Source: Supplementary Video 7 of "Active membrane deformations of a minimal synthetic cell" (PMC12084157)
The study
No living cells are used. The authors enclose short stabilised microtubules, kinesin motors, the crosslinker anillin and ATP inside giant lipid vesicles. The microtubules form bundles that the motors extend. The authors film membrane and microtubules together to ask how the two relate.

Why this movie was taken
To measure microtubule motion next to the membrane of one active vesicle, in confocal images of its equatorial plane. Three panels, unlabelled: left, membrane (red); middle, microtubules (white), apparently a processed version of the channel (our reading); right, microtubules (white) with arrows around the outline. Arrows give the flow computed by optical flow in a 2 µm wide zone near the membrane: red clockwise, blue counterclockwise, length showing speed. The arrows are an analysis overlay. The printed clock runs from 00:00 to 06:38, apparently min:s, about 1 s per frame; the caption instead says 4 s intervals. Scale bar 20 µm according to the caption.

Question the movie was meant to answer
How do microtubules move along the membrane, in which direction and how fast, and does this vary with place and time?

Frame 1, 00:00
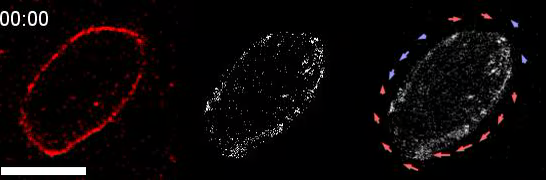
This is a reconstituted cell: a lipid vesicle holding short stabilised microtubules, kinesin, anillin and ATP. Anillin holds filaments together in bundles, while kinesin spends ATP walking along them. In related active gels, motors that link oppositely oriented neighbours slide them apart, so bundles lengthen, buckle and push on their surroundings. Because the filaments are stabilised, motion should come from sliding and transport rather than from polymer growth. The experiment asks whether this activity produces organised flow beside the membrane, and how that flow relates to vesicle shape.

The vesicle is already far from spherical, roughly 33 by 18 µm in this section. Passive tension would round a taut vesicle, so the membrane probably has excess area and bundles may be stretching it, though one frame cannot show force. Microtubules are enriched beneath the membrane, especially along the lower flank and near both ends, and are sparser in the lumen.

The cortical flow is not one uniform rotation. Microtubules run clockwise along the lower flank and around the lower end, but counterclockwise along much of the upper flank and near the upper end. Opposing streams therefore meet near each end and part along the flanks, as outward-extending bundles might produce. Whether this pattern lasts is still open.

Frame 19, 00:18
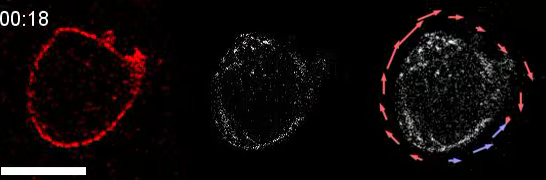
The elongated shape collapses within 18 s: the vesicle goes from a spindle through a teardrop to a nearly round body about 26 µm across. Bundles bracing the long axis have probably slid, buckled or reoriented, letting the membrane recoil, though a vesicle turning through the focal plane could contribute. As it rounds, membrane gathers into a small bud at the upper end, present from 00:03 onward. A larger, ragged tuft springs up on the right side only at 00:18, within one second. Microtubule signal reaches this tuft, so bundles may be pushing membrane out there; slack membrane folding, or a steep wall of membrane sweeping through the focal plane, would look similar.

The flow reorganises just as fast. At 00:06–00:09 microtubules stream along both flanks toward the upper tip and part at the opposite end, so the two-ended pattern suggested earlier did not last. The meeting point then shifts along the top, and by 00:18 lies on the right side, just below the new tuft. Flow and deformation therefore seem linked, but moving membrane can itself register as microtubule flow.

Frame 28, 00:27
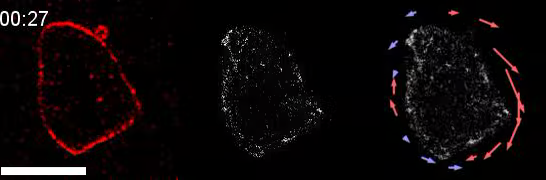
The vesicle bulges out to the right and takes a new shape: the right-hand tuft is gone by 00:19, after a single second, as that side draws out into a smooth taper. Folded membrane pulled flat by bundles pushing outward would explain this, but so brief a tuft could equally be steep membrane passing through the focal plane as the bulge swung out. The older bud at the top flattens at the same time. The taper then sharpens, and by 00:27 the body has three corners joined by flattened sides. Microtubules are concentrated at the upper-left and right corners, as expected if bundles brace the membrane from within. A small ring-shaped bud reappears on the upper right flank at 00:26, so some excess membrane remains.

Microtubule flow reverses within seconds. At 00:20–00:22 streams along both flanks converge on the upper-left corner; by 00:24 the right flank runs clockwise instead, and by 00:26–00:27 the main convergence lies at the newly sharpened lower corner. Perhaps flow feeds the corners, but the right corner itself shifts downward, so part of that fast clockwise flow may be shape change.

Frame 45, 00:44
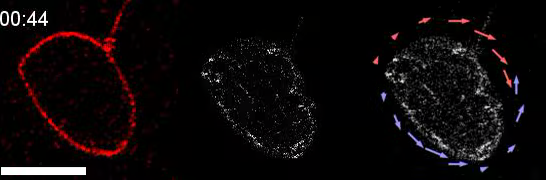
A thin membrane tube now runs out from the vesicle's upper right flank. The bud there persists throughout; a faint strand appears beyond it by 00:41, and by 00:44 it runs outward for more than 10 µm. A bundle could have pushed the tube out, drawing on excess membrane, but microtubule signal along it is faint, no stronger than over the microtubule-poor bud. In a companion movie, tubes poked out by bundles are packed with microtubules. A nearly empty membrane tether swinging into focus is therefore at least as likely.

The body loses its right and lower corners by 00:30, becoming a smooth oval, then grows a new left corner, enriched in microtubules, by 00:41. Bracing bundles have probably released and re-engaged elsewhere.

Cortical flow reorganises too. The fast clockwise stream on the right flank weakens, and the left flank runs clockwise at 00:36–00:38 before its lower part reverses by 00:41. By 00:44 streams part near the left corner and meet on the right flank below the tube. Corners can therefore be flow sources, which weakens my suggestion that converging flow feeds them.

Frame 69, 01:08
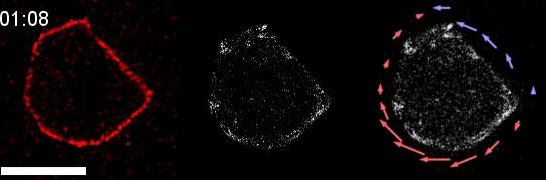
The vesicle keeps exchanging one set of braced corners for another, probably as bundles push on the membrane, slip and push elsewhere. The body becomes angular by 00:48 while the bud sinks into the flank. The tube lets go of view more slowly, with a faint strand remaining until about 00:50, so it has retracted or moved out of focus. By 00:56 the body is a rounded triangle with microtubules gathered at its vertices. Its upper side bows inward at 01:00, so the membrane there is still slack rather than taut. The body rounds by 01:04, then a sharp right corner lined with microtubules forms by 01:08, with an almost straight side up to a top corner.

Cortical flow is more persistent now. From 00:52 to 01:08, microtubules on the upper left and upper right flanks run toward the top, though their meeting point wanders and the lower half keeps reversing. At 01:08 streams part at the right corner yet meet at the top one, and the left corner changed from source at 00:44 to convergence zone at 00:48. Corners therefore have no fixed flow direction; perhaps it depends on whether a bundle is extending or retreating, with moving membrane contributing.

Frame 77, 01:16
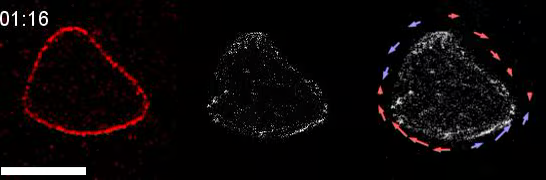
The right corner fails as a brace while a left one takes over. It sharpens at 01:09, and by 01:11 a short membrane spike projects from it, with faint microtubule signal at its base. The spike has shrunk by 01:12, and the corner is rounded by 01:13. A bundle end has probably pushed out membrane briefly, then slipped or buckled, though the spike may simply have left focus. The upper left flank flattens and the lower side rises, giving a smaller, rounded triangle. Volume should barely change in seconds, so the vesicle has probably bulged or turned out of plane.

The convergence at the top corner ends by 01:09, when microtubules stream past it to the left corner. That meeting point lasts through 01:16, beside bright microtubules. The lower right flank reverses by 01:11 and the upper right by 01:15, so streams now part at the top and bottom and meet at the left and right corners. The right corner was a source while sharp and is a sink once blunt. The rising lower membrane may contribute to the apparent flow.

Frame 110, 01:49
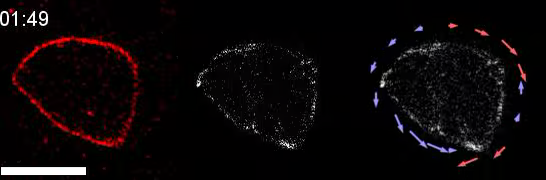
A bundle now appears where the bracing idea predicts one. At 01:27 a straight microtubule line spans most of the base, just inside the membrane and running toward the microtubule-rich left and right corners, while the vesicle is a dome with a flattened base. The bundle was probably holding those corners apart like a strut, though force is not measured. By 01:38 the base bows inward and the body is rounder, so that brace has probably slipped or buckled. By 01:44 a new corner juts from the upper left; by 01:49 it and the bottom corner are both rich in microtubules, with an almost straight side between them.

At 01:32 microtubules stream counterclockwise around essentially the whole outline, but by 01:38 the upper right flank runs clockwise. Whole-vesicle turning could contribute. The lower left flank stays counterclockwise, feeding a convergence near the lower right bulge, later the bottom corner. At 01:44 and 01:49 flow passes straight through the left corner, so a corner need not be a source or a sink.

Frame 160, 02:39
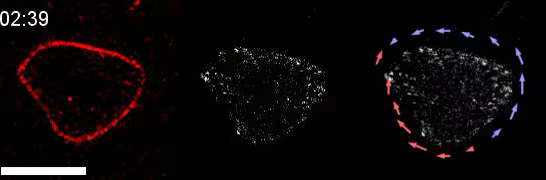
The vesicle keeps rebuilding its corners, but the cortical flow settles into a longer-lived two-stream pattern. The bottom corner is rounded by 01:57. By 02:06 the left corner is blunt too, and a microtubule-tipped right corner has formed, with streams parting beside it. By 02:14 the right side is round and the left corner is back. Bundles have probably slipped and braced the membrane elsewhere. By 02:31 microtubules cluster at a left and a lower right corner. At 02:34–02:36 the body is briefly drawn out to a pointed bottom between nearly straight sides, and a short spike of membrane projects from the right corner at 02:35, probably poked out by a bundle end. By 02:39 the point is blunter, leaving a rounded triangle with microtubules still at both side corners.

From 02:14 to 02:39, sampled frames show microtubules parting on the right or lower right, later at the bottom, and running along both flanks. The meeting point wanders more, from the top to the left corner, back to the top, then just above the left corner. The vesicle's centre barely moves, so steady drift cannot explain this; sliding bundles may sustain it, with shape change still contributing. At 02:34–02:36 streams part close to the pointed bottom, while at 02:39 flow passes through the right corner, so corner and source are only loosely coupled.

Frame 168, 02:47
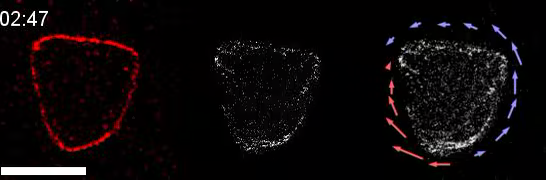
The two side corners now ride upward with the cortical streams, so the vesicle turns from a wide rounded triangle into a taller shield. From 02:39 to 02:47 it narrows from about 30 to 25 µm and lengthens from about 24 to 27 µm. Both corners stay rich in microtubules, so the same braces have probably slid along the membrane instead of collapsing and re-forming. Flow on the upper right is fastest near 02:42 as that corner rises, so membrane movement probably adds to it.

The two-stream pattern persists: microtubules part around the bottom end, where the source shifts back and forth, and meet near the upper left, settling at the left corner by 02:46. From 02:44 a dense microtubule band lines the bottom membrane. Streams leaving that region should thin it, so filaments probably arrive from the lumen or from above or below the plane. A bundle pressing there could help lengthen the vesicle, though one merely turning into focus would look similar.

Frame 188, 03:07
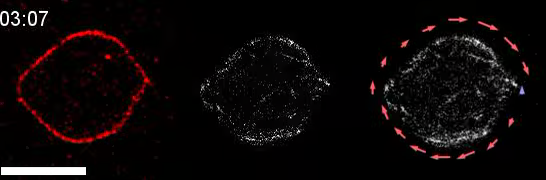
The vesicle loses its shield-shaped brace, relaxes, and is stretched again along a new axis. Its upper corners soften, and by 03:00 it is almost round, about 27 by 25 µm. By 03:04 a right corner with microtubules at its tip faces a left one, and by 03:07 the vesicle is a 30 µm wide lemon. Old bundles have probably slipped and others engaged, though reorientation through focus remains possible.

The earlier two-stream pattern breaks down. By 02:57 microtubules across the top run clockwise and meet the fast stream rising on the right flank. That stream apparently carries a dense microtubule patch upward, and the corner forms where it arrives, so here convergence may indeed help build a corner. The bottom band thins by 02:54, as outflow predicts, and is dense again by 03:04.

The left flank then reverses, leaving almost the whole outline clockwise at 03:07, opposite to 01:32. The corners do not turn with this flow, which argues against rigid vesicle rotation.

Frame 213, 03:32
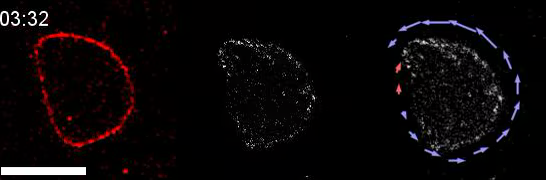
Bundles first pull the vesicle into a sharp quadrilateral, then lose the long sideways brace. By 03:15 four corners, all containing microtubules, are joined by nearly straight sides, as expected for membrane stretched over several bundle tips. The right corner then travels up and over the shoulder, about 12 µm in 9 s, and is blunt by 03:28. Because this exceeds typical kinesin-1 walking speed, recoil of a slipping brace or several sliding steps in series probably contribute. The section narrows from about 31 to 23 µm with little change in height, so the vesicle has probably bulged or turned out of plane.

Cortical flow is fastest beside that travelling corner, so membrane movement probably inflates the arrows. The left corner meanwhile climbs clockwise, opposite to the right one, again arguing against rigid rotation. By 03:32 most of the outline runs counterclockwise, reversing 03:07, and meets a short clockwise stream at the microtubule-rich upper left corner. The nearly straight left side has become the source.

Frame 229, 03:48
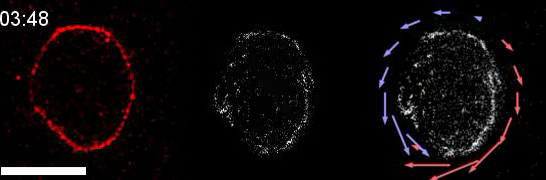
Bundles slide the vesicle's main corner down its left flank, converting a teardrop into an upright oval about 24 by 29 µm. The upper left corner sharpens until 03:40. Its microtubule cluster then descends roughly 12 µm in 8 s, reaching a small membrane kink by 03:48. The brace has probably slid rather than vanished. Its speed again exceeds typical kinesin-1 walking, so membrane recoil or summed sliding probably helps.

Counterclockwise flow gives way to two streams parting on the upper right. The right flank reverses by 03:35, and clockwise flow spreads around the bottom, carrying the meeting point to the left flank by 03:40. The advancing corner's counterclockwise stream then drives it back down the lower left. A dense microtubule patch moves down the right flank while that outline barely shifts, so this stream probably reflects real transport. The exceptionally long, partly crossing arrows at 03:48 are less secure beside the kink.

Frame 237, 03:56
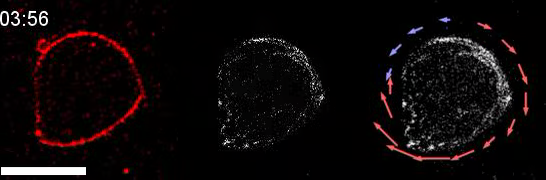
The vesicle turns its sliding brace into the corner of a stretched rounded triangle. The kink is gone by 03:49, but its microtubule cluster keeps sliding down the left flank, which is nearly straight by 03:53. By 03:56 sharp lower left and right corners hold microtubules. From 03:51 several curved bundles appear inside the upper right membrane, then draw together into a dense band ending at the right corner. They have probably slid against the membrane or entered from another plane, and the band may be pushing that corner out. Spare membrane gathers into a tuft, later a ring-shaped bud, at the upper left from about 03:53.

Streams still part near the top, but the clockwise one wins: their meeting point climbs from the lower left to the upper left flank. A bright microtubule cluster travels about 9 µm along the bottom in 8 s, supporting real transport despite the changing shape. At the lower left it meets the cluster descending the left flank, and the corner sharpens where the two collect. This is the clearest case so far of opposing transport building a corner; flow then passes through, so convergence may not be needed to maintain it.

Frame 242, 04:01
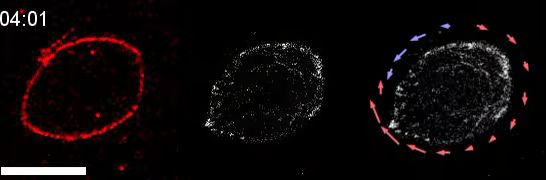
The vesicle relaxes its triangular brace and is stretched along a new oblique axis, from lower left to upper right. The right corner slides clockwise and blunts from 03:58, while the dense bundle that ended there loosens. Curved inner bundles separate from the membrane-lining layer by about 4–5 µm, and microtubules concentrate beneath a fuller upper right shoulder. The bundle has probably peeled apart and shifted its push from corner to shoulder, although bundles at another height may be entering focus.

The lower left corner keeps its bright microtubule tip and climbs clockwise by about 6 µm in 5 s, so this brace slides rather than collapses. The upper left membrane tuft instead moves down a few micrometres, with the counterclockwise stream, arguing against rigid rotation. Thin strands extend from it by 04:00–04:01, showing that spare membrane remains.

Streams still part near the top and meet on the left flank, above the climbing corner. The clockwise stream loses about half its speed between 03:59 and 04:01, while the outline is still moving nearly as fast as before. That stream was therefore probably mostly microtubule transport rather than moving membrane.

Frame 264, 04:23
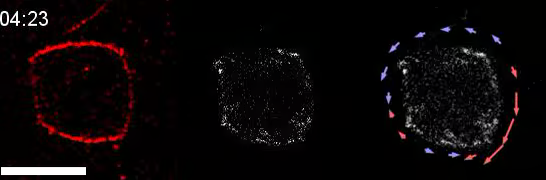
The vesicle loses its oblique brace and is re-braced as a square. Until 04:12 it stays about 30 µm long, with microtubules at the right corner, which sharpens as it slides clockwise. By 04:16 that corner has dropped and blunted, the lower right membrane crumples inward, and width falls to 26 µm. The brace has probably buckled, releasing tension: a long arched bundle crosses the lumen at 04:16–04:19, although it could have entered from another plane. By 04:23 microtubules gather at four corners of a section only 24 µm across, so volume has probably shifted out of plane.

Cortical streams repeatedly change source. Flow meets at the bottom at 04:12–04:16, where a microtubule-rich point forms. By 04:23 fast clockwise flow on the right meets a weak opposing stream near the microtubule-dense lower right corner, again linking convergence with corner building, though moving membrane may contribute.

A membrane strand about 11 µm long persists above the vesicle, carrying little microtubule signal, so spare membrane remains stored outside the body.

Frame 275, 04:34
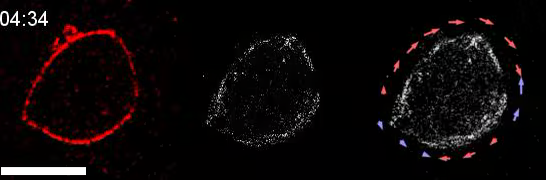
The vesicle gives up its square bracing and is stretched again from lower left to upper right. The upper left corner softens by 04:27, while microtubules make the lower right corner sharp. From 04:28 that corner blunts and its bulge rises about 10 µm in 6 s, so its brace has probably slipped along the membrane. Meanwhile the lower left tip moves outward and microtubules stay concentrated at the top right corner; this diagonal lengthens from about 26 to 30 µm, giving a teardrop with a nearly straight upper left flank.

At 04:28–04:30 streams converge on both ends of this future axis, supporting a role for convergence in corner building. Counterclockwise flow peaks beside the rising bulge at 04:32, so membrane movement probably contributes. By 04:34 the upper left flank has reversed, and the meeting points have shifted to the right bulge and the bottom, so established tips do not need converging flow.

The external strand gives way to a looped tuft at the upper left, probably spare membrane gathering there.

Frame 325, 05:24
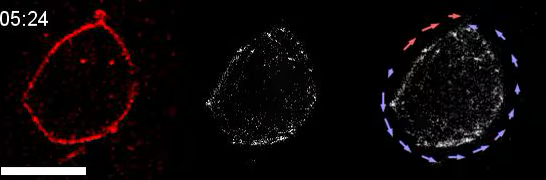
The vesicle loses its diagonal brace, is squeezed into a narrow upright shape, then is drawn out again toward the top and left. The lower left tip extends until 04:42, with microtubules also at a right corner, but is gone by 04:51. The section narrows from about 29 to 20 µm by 04:59. At 05:07 its flat top spans two microtubule-rich corners, as expected if bundles brace it there. By 05:16 it is almost round and larger in section, so volume has probably returned from out of plane. A microtubule-tipped left corner and a pointed top follow by 05:24.

The cortical flow briefly becomes a single rotation. Until 04:59 both upper flanks feed a convergence between the top and upper right. At 05:01–05:02 microtubules run clockwise, slowly, around essentially the whole outline while the narrow shape stays upright, so this is not the vesicle turning in the plane. A counterclockwise stream then grows from the bottom up the right flank, fast at 05:07–05:12, and restores the upper convergence. The membrane tuft, flattened or out of focus near 04:55, shifts about 7 µm clockwise overall toward this zone, and the final top corner forms beneath it. Cortical flow may therefore drag spare membrane, although shape change could also move it.

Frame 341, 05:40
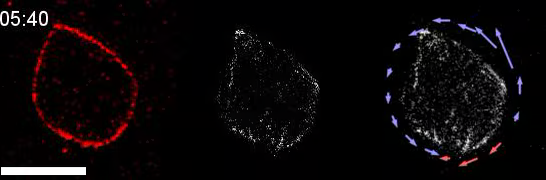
The vesicle trades its left brace for one that slides across the top, turning the teardrop toward the upper left. The left corner first sharpens and sends out a short membrane spike by 05:27–05:29, with microtubules at its base. By 05:32 the spike is gone, and by 05:35 the corner is smooth, so a bundle end has probably pushed and slipped. The top tuft vanishes by 05:29, either absorbed as the membrane was stretched or out of focus.

The top corner then gains a dense microtubule tip and moves about 10 µm counterclockwise over the interval, roughly 0.6 µm/s. Unlike earlier faster corners, this does not exceed kinesin-1 gliding speeds of just under 1 µm/s (PMC3108588), so sliding alone could carry it. The microtubule-tipped right corner stays put, arguing against rigid rotation.

At 05:29–05:30 microtubules run counterclockwise around nearly the whole outline. From 05:32 a clockwise stream returns on the lower right, so streams part on the right flank. The counterclockwise one at times meets a weak opposing stream on the upper left, then by 05:40 passes the top corner to the bottom, where microtubules gather and streams converge. Its long upper right arrows lie beside membrane that is almost still, so here they probably report real microtubule movement.

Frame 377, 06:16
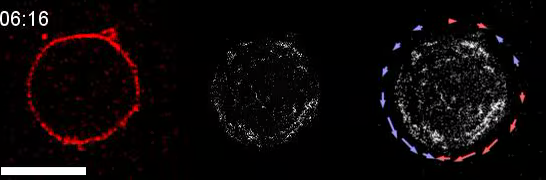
The vesicle swaps its upper-left brace for one at the bottom, then loses that too and relaxes to a near-circle about 26 µm across. The upper-left corner blunts by 05:46 as streams along both flanks converge on the microtubule-rich bottom. A point forms there by 05:52 and the section becomes a narrow upright lemon by 05:58, again linking convergence with corner building. Counterclockwise flow then passes through the tip, and by 06:04 a blunter corner lies at the lower right, so the brace has probably slid before slipping by 06:16.

A bright microtubule cluster appears progressively lower on the right flank, about 12 µm between 05:52 and 06:10. If it is one cluster, its roughly 0.7 µm/s fits kinesin-driven transport. A dense band lines the lower right by 06:16, when streams meet at the bottom and upper right.

A membrane tuft appears by 05:52 where streams part, not meet, weakening my suggestion that converging flow gathers spare membrane. It persists through rounding, so slack remains.

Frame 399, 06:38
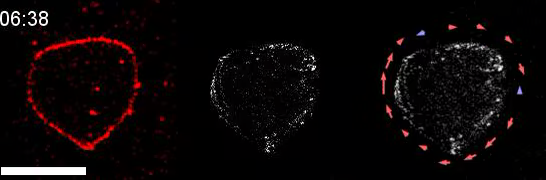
The vesicle re-braces itself from a near-circle, first as an upright egg about 24 by 29 µm at 06:23–06:27, then as a rounded triangle about 26 µm across. The bottom begins to taper where streams met at 06:16–06:23. By 06:31 it is a sharp corner with a microtubule cluster at its tip, probably held out by bundle ends. Flow then passes through it, counterclockwise at 06:34 and clockwise at 06:38, yet the corner persists. This again suggests that convergence may help build a corner but is not needed to keep it.

The upper right tuft is absorbed by 06:27. Another bud, seen on the right flank from 06:23, is gone by 06:34, as the flanks straighten and microtubules gather at the upper right shoulder. Stretching probably consumes this slack, though focus could hide it.

The right flank switches from strongly counterclockwise at 06:27 to clockwise by 06:31, so the movie ends without a lasting direction. Arrows are mostly short at 06:38, and moving membrane may have inflated the earlier peaks.

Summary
Kinesin spends ATP sliding stabilised microtubules that anillin holds in bundles, and the bundles appear to brace the soft vesicle from inside. No force is measured, so this remains an inference. Microtubules are enriched beneath the membrane and especially where it is sharply curved. The vesicle repeatedly forms, slides and loses these corners. An initial spindle (00:00) rounds up by 00:18. Triangles follow (00:27, 00:56, 01:16), then a dome with a straight microtubule bundle along its base (01:27), a shield (02:47), a lemon (03:07), a teardrop-like form (03:32), a square (04:23), a near-circle (06:16) and a rounded triangle (06:38). Microtubule clusters outlast these shapes: several slide along the membrane for tens of seconds while corners come and go. Slack membrane appears as buds, tufts and thin tubes (00:03, 00:44, 04:23); buds often disappear as flanks straighten, and the tubes carry few microtubules. No shape or direction wins: clockwise and counterclockwise flow are about equally common, and both shape and local flow direction lose their memory within about 20 s. Bundles probably extend, slip or buckle, then push elsewhere. Changes in section size imply that some movement occurs out of plane.

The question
The movie answers much of it. Microtubules run along the membrane both ways, usually as opposing streams that part and meet at shifting places. Flow has four streams at 01:16, is almost wholly counterclockwise at 01:32 and 05:29, and almost wholly clockwise at 03:07 and 05:01. The arrows have no scale, but their direction mostly agrees with the visible drift of microtubule clusters, and longer arrows go with faster drift. Sideways drift along the membrane is typically about 0.4 µm/s, and tracked clusters and corners move 0.6–1.4 µm/s, around or somewhat above kinesin-1 gliding speeds of just under 1 µm/s (PMC3108588). Moving membrane may inflate individual peaks (03:22, 04:23), but the outline itself moves in and out at only about 0.1 µm/s and hardly predicts arrow length. The printed one-second clock is probably right rather than the caption's 4 s: a faster recording of the same vesicle, with its own millisecond clock, agrees with it. Distances rest on the captioned 20 µm bar; the bar captioned for that other recording does not agree with it.

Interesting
1. Corners slide along the membrane, sometimes in opposite directions (03:15–03:32). Bundle ends may glide beneath the membrane, so the vesicle is not simply rotating. Fairly confident of the sliding, less of the mechanism. Test: fast 3D imaging with sparsely labelled microtubules and membrane-bound beads.

2. Converging flow tends to precede a corner by roughly 5–8 s across the whole movie, most clearly where two microtubule clusters meet at the lower left (03:48–03:56), yet flow later passes through persisting corners. Convergence may deliver microtubules that build a brace without being needed to hold it. Moderate confidence: the correlation is weak, though well above chance, there are counterexamples, and shape change could create part of it. Test: subtract membrane velocity and repeat the time-lagged analysis across many vesicles, then slow the motors with less ATP.

3. Tufts and buds come and go as the outline slackens and straightens (03:53, 06:23–06:34), perhaps acting as membrane reserves that permit large deformations. Low to moderate confidence, since some last only a second (00:18) and focus could hide them. Test: volumetric imaging of total area, tension-sensitive dyes, and osmotic deflation or inflation to change the slack.

